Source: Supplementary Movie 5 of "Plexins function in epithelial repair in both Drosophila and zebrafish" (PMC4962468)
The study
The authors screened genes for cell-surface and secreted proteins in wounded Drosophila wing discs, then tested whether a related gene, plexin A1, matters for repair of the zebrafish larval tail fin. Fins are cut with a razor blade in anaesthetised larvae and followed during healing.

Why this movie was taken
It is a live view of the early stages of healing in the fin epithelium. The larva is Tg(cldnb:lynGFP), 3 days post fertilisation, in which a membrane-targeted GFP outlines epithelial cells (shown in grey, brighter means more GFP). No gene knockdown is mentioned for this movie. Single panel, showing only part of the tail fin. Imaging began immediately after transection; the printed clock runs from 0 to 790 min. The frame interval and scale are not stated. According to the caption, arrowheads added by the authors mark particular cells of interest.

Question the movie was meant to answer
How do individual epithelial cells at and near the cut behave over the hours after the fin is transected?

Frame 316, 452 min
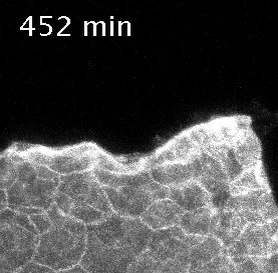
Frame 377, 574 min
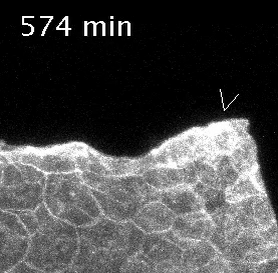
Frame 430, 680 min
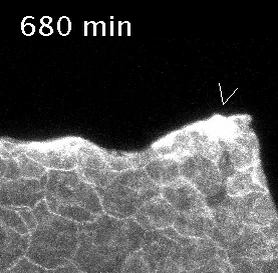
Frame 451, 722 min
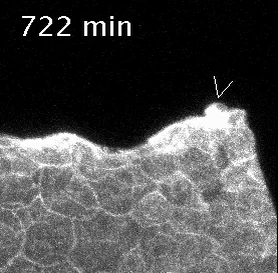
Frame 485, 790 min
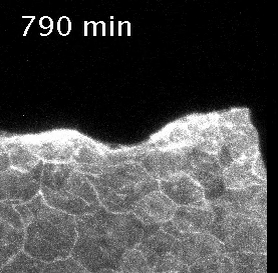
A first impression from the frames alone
Very late expulsion of a single intact rim cell, about 12 hours after the cut. Seen: a rounded profile inside a lynGFP-rich ring has a wide interior at 624 min and only a small opening at 650 min. It is a solid bright mass by 678-680 min, a projecting knob at 706-722 min, and a free, smooth, round body at 734 min above an uninterrupted rim. Established: neighbours in other epithelia can squeeze a cell out while keeping the sheet sealed. Inference: the healing margin still selects and removes whole cells long after rapid compaction has ended, perhaps as quality control, crowding relief or delayed death. The timing and the intact sphere are the unusual parts, because early debris is expected after cutting but a slow single-cell exit at this stage is less so.

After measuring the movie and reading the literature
A whole cell pops out of healing fin
In one movie of one cut zebrafish larval fin, a single cell near the fin's corner brightened, bulged out and detached as a round body about 12 hours after the cut while the fin outline stayed closed; the source paper already shows this same cell, though its figure labels it as taking 16 minutes where the movie clock gives about 90.

What cannot be tested comes first: there is one cell, in one fin, with no uncut fin, death marker, myosin marker or depth stack. Any cause is therefore inferred.

What is seen is clear. Near the corner of the cut fin, a ring of membrane GFP tightens and its core fills between 638 and 656 min, from 175 at its darkest to 248 grey levels, while the rest of the tissue stays flat. A saturated plug lasts to about 696 min. A knob then rises, lifting the crest from row 114 to row 97. The body is attached at 732 min and free at 734 min, nearly circular and 29-31 px across. The outline beneath is unbroken in the next frames, and the body is gone by 738 min. A ring is visible by eye from about 500 min, but tracking confirms this core only from 636 min, and other ring-like cells stay in the sheet. The bright patch starts to shrink before release. The sphere is filled with textured GFP, so 'intact' means round only.

The biology is ordinary and already published. The authors' arrowhead marks this cell, and Fig. 6h is this event rotated by 90 degrees, captioned epithelial cell extrusion, with a mean of 2.75 extruded cells in 5 h. They report apoptotic features in extruded cells and a few caspase-positive cells in control fins at 9 h, so an exit at 12 h is no great surprise. Dying is the likelier state; live exit is not excluded, and another study saw little caspase signal in cut fin folds. Quality control, selection and crowding relief remain untested.

Comparing movie with figure gave two cautions. The figure spaces its panels 4 min apart, but the matching frames from the second panel to the last span about 90 min with gaps of roughly 44-52, 30-42 and 4-8 min. No constant frame interval makes these equal, so either the labels or the clock are wrong. The match was by eye. Also, 'Wound edge' is printed along the movie's right side, so placing the cell on the healing rim is uncertain.

Elsewhere, dying cells leave wounded Drosophila discs over hours, and a ring ejects damaged cells in zebrafish embryos within minutes. Seven searches found no separate account of late extrusion in cut larval fins. What is left as new is the clock time and pace of one cell, which the paper's own labels contradict.

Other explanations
1. Live extrusion, for example from crowding. For: smooth sphere; crowding extrusion in developing zebrafish fin is cited in a check. Against: only the paper's caspase data from other fins. About 15-20%; not excluded.
2. Debris or a cell from outside the plane resting on the rim. For: no depth data, and the saturated patch shrinks before release. Against: the object brightens inside the outline from 638 min and the crest then rises over it step by step. About 4%.
3. Focus or stage jump. Against: neighbouring cells and crest stay sharp across frames 456-458 and interior brightness is flat. Under 2%.
4. A resident non-epithelial cell, such as a leukocyte leaving. Identity untested. Against: it stays in place while it brightens. About 5%.
5. Late quality control or crowding relief as part of healing (first reader's inference). One event, no uncut fin, no marker: the movie cannot test it.

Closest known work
Nearest: PMC4962468 (source; opened), the same event in Fig. 6h with counts of extruded and caspase-positive cells. Left over: only the clock time and slow staging of this 1 cell, and the mismatch with the figure's labels.
PMC6925126 (opened, passages): dying cells extruded from wounded Drosophila discs over 3-9 h via JNK and Slit-Robo; cites the source paper for fish. Different tissue, fixed time points.
PMC5665469 (opened, passages): actomyosin ring ejects a laser-damaged cell in zebrafish embryos, watched for 5-10 min. Same kind of process, earlier stage, faster.
PMC4337653 (opened, passages): zebrafish S1P receptor mutants cannot extrude apoptotic epidermal cells and form masses. No fin cut.
PMC3527495 (opened, passages): cut larval fin folds; no significant caspase signal; actin cable gone by about 1 h; the passages read do not mention late shedding.
PMC12571905 (abstract start only): crowded live cells with least energy are extruded.

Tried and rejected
Automatic search for the ring centre jumped to other dark cores between frames 360 and 406, so measured values are used from frame 408 on and any earlier ring is by eye. The first outline measurement was clipped by its search window and repeated on the largest connected object. Sphere detection missed frame 457 and was repeated. Fall of the saturated patch as a sign of release was dropped, since it starts before release. Extrusions per hour were not counted: only 2 arrowed bodies. The figure is not available to scripts, so panels were matched by eye.

